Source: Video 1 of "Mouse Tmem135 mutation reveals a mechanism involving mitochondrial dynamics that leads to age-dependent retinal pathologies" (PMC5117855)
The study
The authors study a mouse line carrying a mutation in Tmem135, a gene whose molecular function was poorly known, and examine its protein in retina, primary fibroblasts and cell lines.

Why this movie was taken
To follow TMEM135 and mitochondria together in a living cell. The cell is from an HT22 line (immortalized mouse hippocampal cells) stably expressing TMEM135-GFP, with mitochondria labelled by MitoTracker Red. Rapid Z-stacks were taken on a spinning-disk confocal (100x objective, 37°C) and processed in Imaris, so the frames show computed objects, not raw fluorescence. Gray: mitochondria, drawn as partly transparent surfaces so that spots behind them can be seen. Magenta: TMEM135 spots within a set distance of the mitochondrial surface. Turquoise: TMEM135 spots farther away. Single close-up view; the straight thin gray lines are not explained and are probably part of the software display. Time interval and scale are not given; many of the file's frames are repeats (about 17 distinct).

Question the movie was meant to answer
Where are TMEM135 spots relative to mitochondria over time, and how does their position relate to any change in mitochondrial shape?

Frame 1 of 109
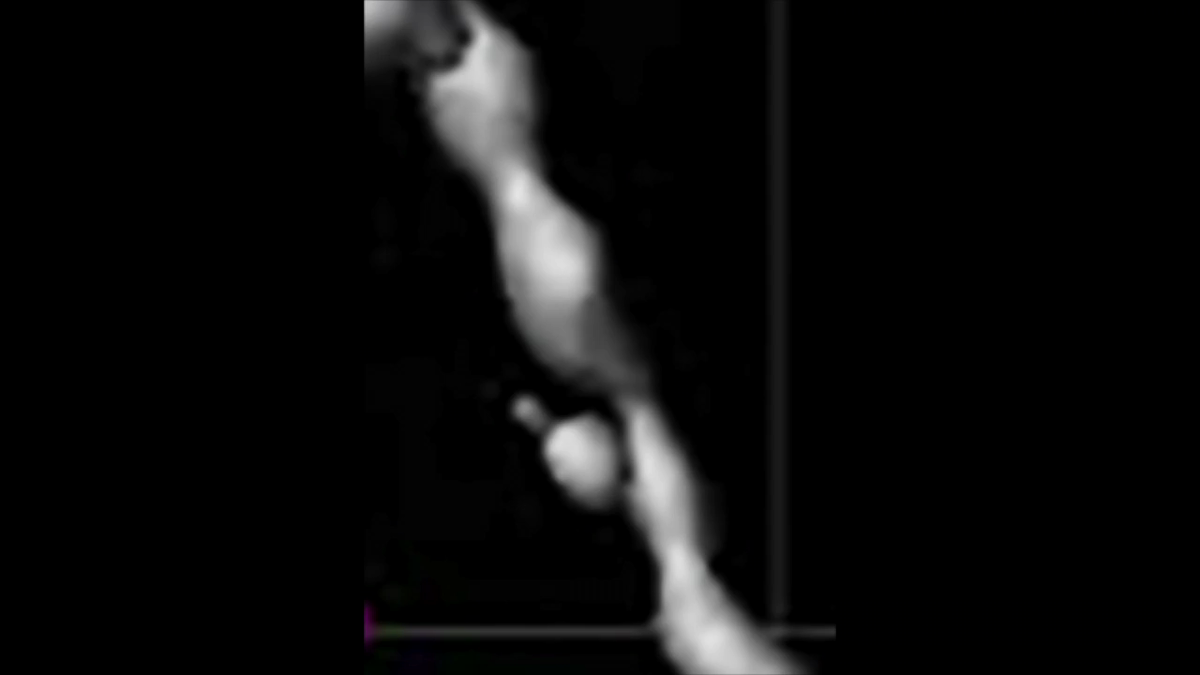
Mitochondria in a mammalian cell are constantly remodelled. In general, Drp1 assembles on the outer membrane, often where ER tubules have already narrowed the organelle, and pinches it in two, while mitofusins and OPA1 fuse outer and inner membranes. The balance sets mitochondrial length and how well contents are shared. TMEM135 is a multi-pass membrane protein of poorly known function, so the experiment asks whether its GFP-tagged spots sit on mitochondria, and whether they arrive before, during or after a shape change.

At this moment one long mitochondrion runs through the view with two clear waists. An upper waist, about 60% as wide as the lobes on either side, separates two swollen segments, and a lower junction joins the second swelling to a thinner stretch. Both could be sites where division might occur, but uneven calibre is also common in tubules that never divide. At the upper end another mitochondrion already overlaps the tubule. Close beside the thinner stretch lies a small rounded mitochondrion bearing a short, knob-tipped protrusion. It appears separate, though a bridge too thin or dim for the computed surface could be missed. Whether it is a recent fission product or a potential fusion partner cannot be told from one frame.

No TMEM135 spot lies on any of these mitochondria, so both waists exist without one. The only spot, classed as mitochondrion-near, just enters at the edge of the view, probably beside a mitochondrion outside it.

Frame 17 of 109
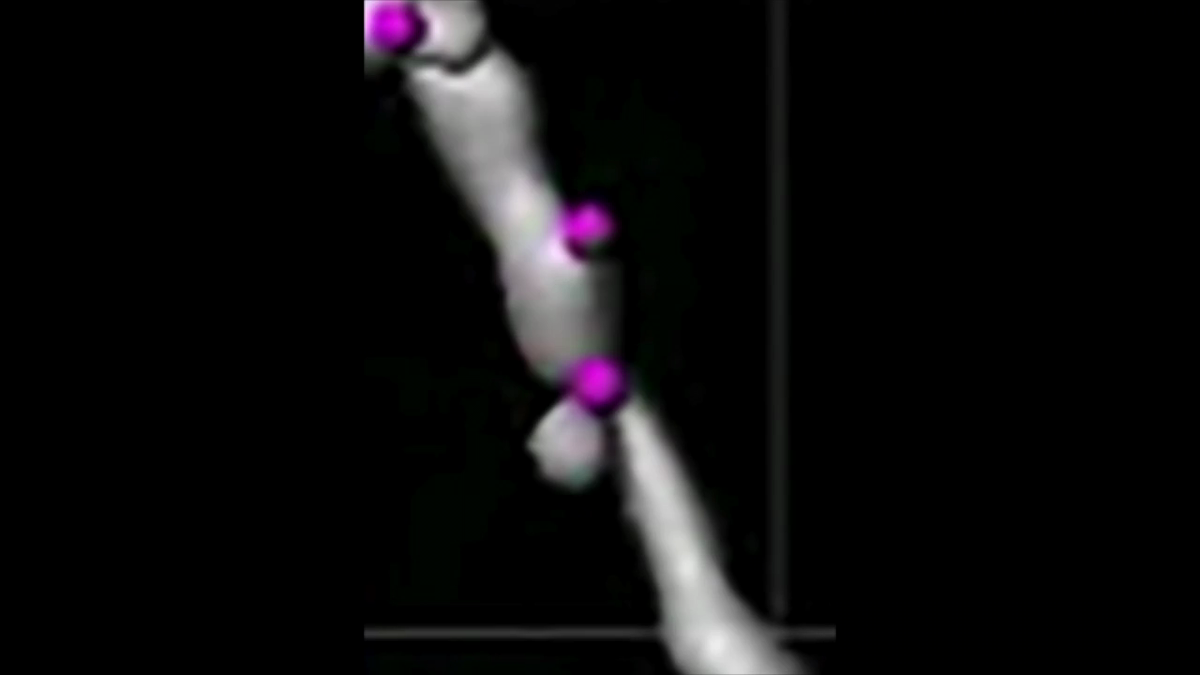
TMEM135 is now on the mitochondria: three spots, all classed as near the surface, sit where there were none. One lies against the flank of the swollen segment, one on the neighbouring mitochondrion that overlaps the tubule's upper end, and one where the swollen segment meets the thinner stretch. That junction was already narrow before the spot appeared, so here TMEM135 came to an existing waist rather than starting it. The spots may have travelled in, perhaps on vesicles, or local protein may have concentrated enough to be detected.

The upper waist has meanwhile relaxed. It is about a third wider and the tubule is nearly even there, so a constriction in this mitochondrion can open again without dividing.

The small mitochondrion has lost its knobbed protrusion, by retraction or detachment, and has shifted from the side of the thin stretch to the lower end of the swollen segment. The junction spot now touches all three pieces, so it cannot be assigned to the tubule's waist alone; it could equally mark a contact with the small mitochondrion.

Neither fission nor fusion is established at the junction, because the rendered spot hides whether the two segments are still continuous. Proximity alone does not show that TMEM135 acts there.

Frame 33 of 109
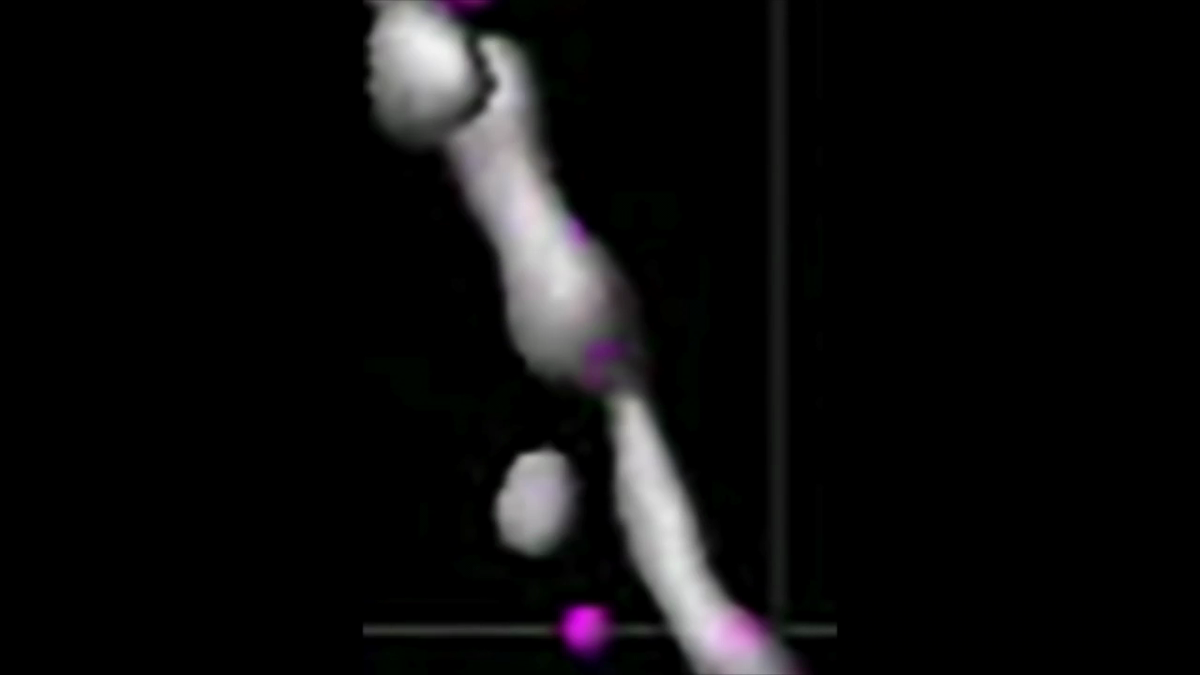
The small mitochondrion has moved away from the junction, leaving a clear gap, so its earlier closeness did not lead to lasting fusion with the tubule. Motors on microtubules could have carried it, though a brief contact or a just-severed bridge cannot be excluded. The junction TMEM135 spot did not leave with it, which favours an association with the tubule.

TMEM135 persists at the flank and the junction, but both spots now show only faintly through the mitochondrial surface. They have probably moved behind or into the rendered organelle, or the tubule has shifted over them; this does not show import into the matrix. With the junction less hidden, the swollen and thin segments still meet at a narrow waist, so TMEM135's presence has not yet been followed by clear division there. The upper waist stays relaxed.

Three more mitochondrion-near spots appear: one on the lower tubule, one in the cytoplasm beside it, and part of one beside the rounded mitochondrion that now covers more of the tubule's upper end. The cytoplasmic spot has a visible gap around it, so being classed as near does not mean touching a mitochondrion in this view.

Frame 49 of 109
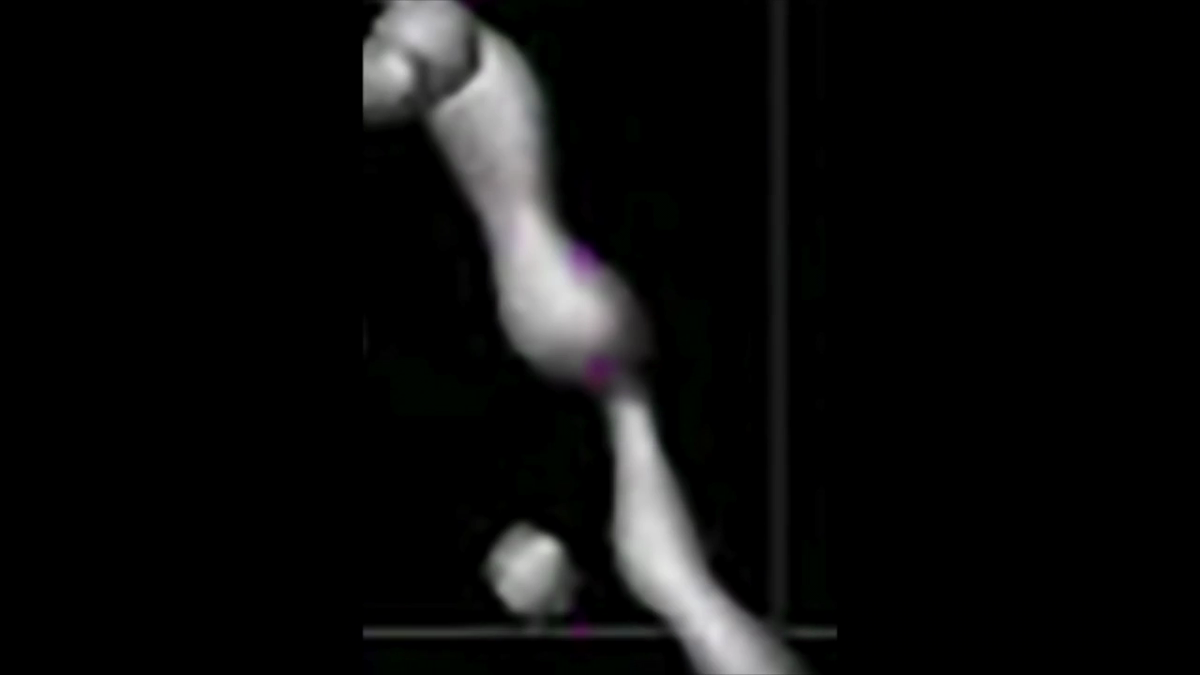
The upper waist is narrowing again, close to where the tubule was narrow at the start, and TMEM135 stays at two places on the tubule. The waist is about a tenth narrower than in the previous step, while the tubule just above and below bulges, so the swollen segment is again narrowed at both ends. One TMEM135 spot sits a short way below this waist and another at the older junction. Because the waist first existed without any spot and opened before re-forming, the flank spot cannot be said to have marked it in advance. The change may be active squeezing, or membrane and matrix redistributing between neighbouring swellings. Neither waist has divided: the junction's computed surface is still continuous, about as strong as before, so no gradual thinning announces a break there.

The spot on the lower tubule is gone. The cytoplasmic one is reduced to a trace at the same place, so it has dimmed or become hidden rather than moved off, while the small mitochondrion has drifted down beside it and become rounder. At the upper end, two rounded bodies lie against the tubule, with the boundary of overlapping neighbours.

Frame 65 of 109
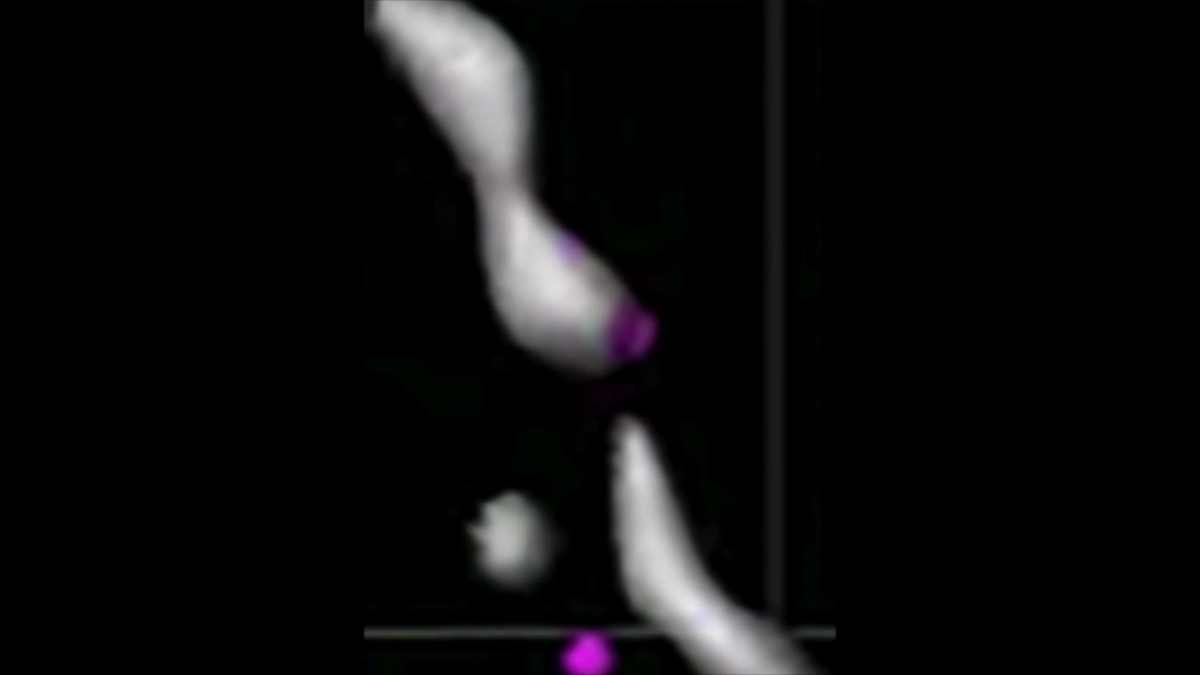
The tubule has now probably divided at the old junction. The swollen segment ends in a blunt tip, the thin segment tapers to a point, and open space about half the swollen segment's width separates them where a continuous bridge remained before. The separation falls within one sampled step, so its speed cannot be resolved. A bridge too thin for the computed surface remains possible until the two ends move independently.

TMEM135 was at this waist before the break, and a larger spot now caps the swollen segment's new end. The cap sits to one side of the tip rather than facing the thin daughter, and is displaced from where the junction spot lay. It could be that spot carried off with one daughter, or a new arrival. The faint tint in the gap is too weak to count as protein. The order here is waist, then TMEM135, then separation. This fits a role late in fission, where Drp1 normally does the cutting, but does not prove one.

The upper waist has also tightened, to about half the width of the lobe above, without breaking, and the flank spot persists about one neck-width below it. The rounded bodies at the upper end have left or merged with the tubule.

In the cytoplasm near the thin daughter a strong mitochondrion-near spot is back close to where only a trace remained, so that spot had probably been hidden rather than lost.

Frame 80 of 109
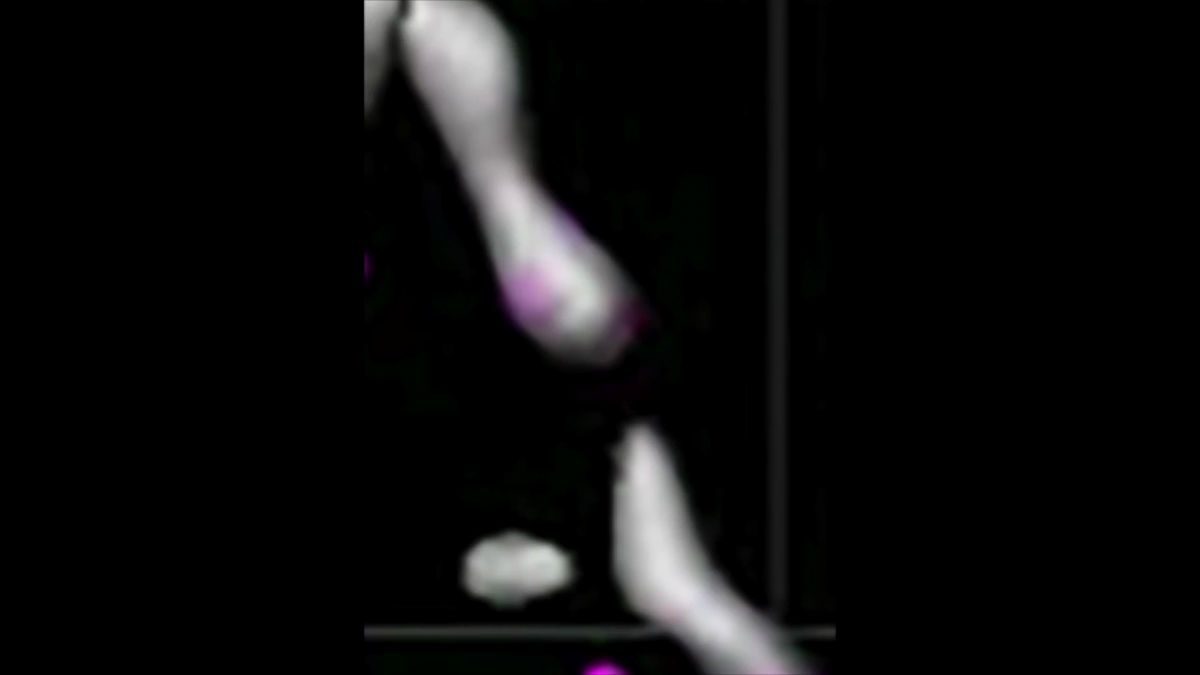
The break at the old junction has held for a second step, which strengthens the case for division. The gap is about a third wider because both ends have drawn back slightly, and the thin segment's pointed end has become blunter, as membrane tends to round up once tension across a neck is released. A very fine bridge is still not excluded.

The upper waist has not followed. It has widened only slightly and still holds as a narrow neck, though the lobe above has slimmed so the taper looks smoother, and the flank TMEM135 spot persists just below it. A nearby spot is therefore not enough to commit a constriction to division, at least over this interval.

On the swollen daughter, the TMEM135 cap is smaller and fainter, and a new spot shows through the opposite flank. Protein may have moved around the end, or a separate spot may have arrived; the sampling cannot tell. TMEM135 is not confined to this daughter: a faint spot shows on the lower part of the thin one, away from the break, and a mitochondrion-near spot remains in the cytoplasm beside it.

The small mitochondrion has elongated and roughly halved its distance to the thin segment without touching it, and another mitochondrion again borders the tubule's upper end.

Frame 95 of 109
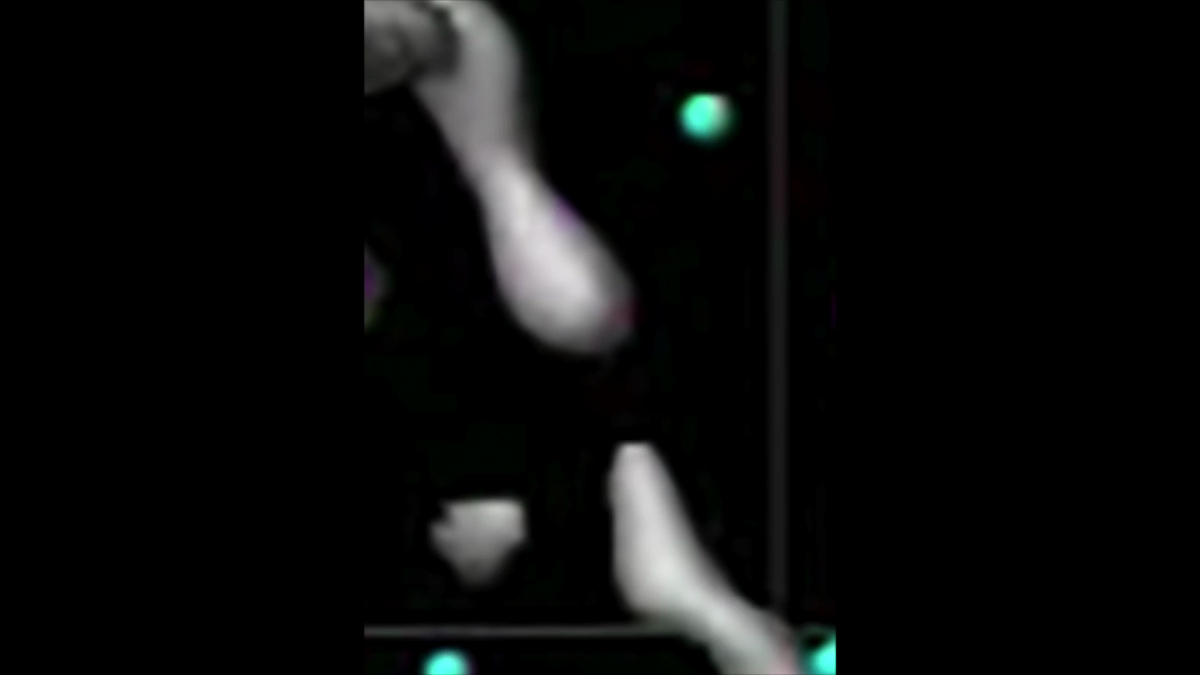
The gap at the old junction has widened again, to nearly the swollen daughter's own width, and both ends are blunt. This makes division the best reading, though a bridge too fine for the computed surface is still possible. Most of the new distance comes from the thin daughter's end drawing back while the swollen end stays put. Its unusually flat tip is probably a rendering edge, not a membrane shape, and may exaggerate the retreat.

TMEM135 is now fading from view on the swollen daughter: the broad spot on its side is gone, the cap is a faint trace, and only the upper flank spot persists, beside a neck that still has not divided. Loss of protein, or spots lying deeper behind the surface, would look alike. At the same step, TMEM135 spots classed as far from mitochondria appear for the first time, one in open cytoplasm and two near the lower edge. One looks close to the thin segment but is presumably separated in depth. Released protein could account for them, but so could vesicles or other organelles entering the view; TMEM135 is found in peroxisomes in brown adipocytes (PMC10541902). A mitochondrion-near spot also remains on another mitochondrion at the side of the view, so not all TMEM135 here has become distant.

The small mitochondrion has retreated from the thin segment without fusing, and a neighbour overlaps the upper end.

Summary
Mitochondria in this HT22 cell change shape as their membranes narrow, relax and, once, probably divide. In mammalian cells generally, Drp1 cuts tubules, often where the ER has narrowed them, while mitofusins and OPA1 fuse membranes. The file holds seven distinct states, the ones annotated here, so nothing between them is seen. At frame 1 a long tubule already had two waists, an upper one and a lower junction between a swollen and a thinner segment, with no TMEM135 spot on either. By frame 17 mitochondrion-near TMEM135 spots lay at the junction and on the swollen segment's flank. The junction held through frames 33 and 49, its spot persisting while the neighbouring small mitochondrion moved away. Between frames 49 and 65 the tubule probably divided there, and the gap widened through frames 80 and 95. A TMEM135 cap lay on the swollen daughter's new end, fading by frame 95. The upper waist, near the flank spot, opened by frame 17, narrowed again at 49, was tightest at 65 and stayed a narrow neck to the end without dividing. Mitochondrion-far spots first appeared at frame 95. No fusion was established. Real durations are unknown.

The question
The movie answers partly. Every TMEM135 spot is classed as near mitochondria until frame 95, but spots also appear and disappear, and some near-class spots lie in the cytoplasm with a visible gap (frames 33, 65, 80), so near does not mean touching. At the junction the order is clear at this sampling: waist without a spot (frame 1), waist with TMEM135 (17 to 49), probable division (65), with separation maintained (80, 95). TMEM135 was therefore close to the site before the break, but did not start the narrowing. The upper waist also predated any spot, and it kept a nearby spot without dividing, so proximity is not sufficient. One probable division, seen as computed surfaces, cannot show that TMEM135 causes division or is needed for it. Other work supports a role: in brown adipocytes TMEM135 promotes mitochondrial division and retention of Drp1 on mitochondria (PMC10541902).

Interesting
1. Two waists had TMEM135 nearby, but only one divided. The junction spot overlay its waist, while the flank spot sat about one neck-width away, so exact position may matter, or another factor such as Drp1 or an ER contact may decide. Confidence is low, with one example each. Imaging TMEM135 with Drp1 and ER markers over many waists, against random spot placement, would test this.

2. After the break, the TMEM135 cap was on the swollen daughter; the thin daughter's new end had none, though a faint spot showed lower on it at frame 80. Unequal inheritance is possible, but so are a new arrival, since the cap was displaced from the junction spot's earlier position, and protein below the spot threshold. Confidence is low. Raw GFP intensity on both tips across many divisions, plus photoconversion of the junction spot before the break, would test it.

3. Mitochondrion-far spots appeared only after division, as spots on the swollen daughter faded. In brown adipocytes TMEM135 shifts from peroxisomes to mitochondria under conditions that promote division (PMC10541902); the reverse trip is not shown here, and unrelated spots may simply have entered the view. In the study's fibroblast movie many TMEM135-eGFP spots lie off mitochondria from its first frame, so distant spots need not follow a division. Confidence in a link is low. Faster tracking with peroxisome, lysosome and lipid-droplet markers would help.

4. The division may itself reflect the experiment. In that fibroblast movie mitochondria fragment across the cell within about a minute, and TMEM135 overexpression promotes division in other cells (PMC10541902), but light damage could do the same. Neither movie includes cells without the tagged protein. Imaging those at the same exposure, and tagging the endogenous protein, would separate these causes.

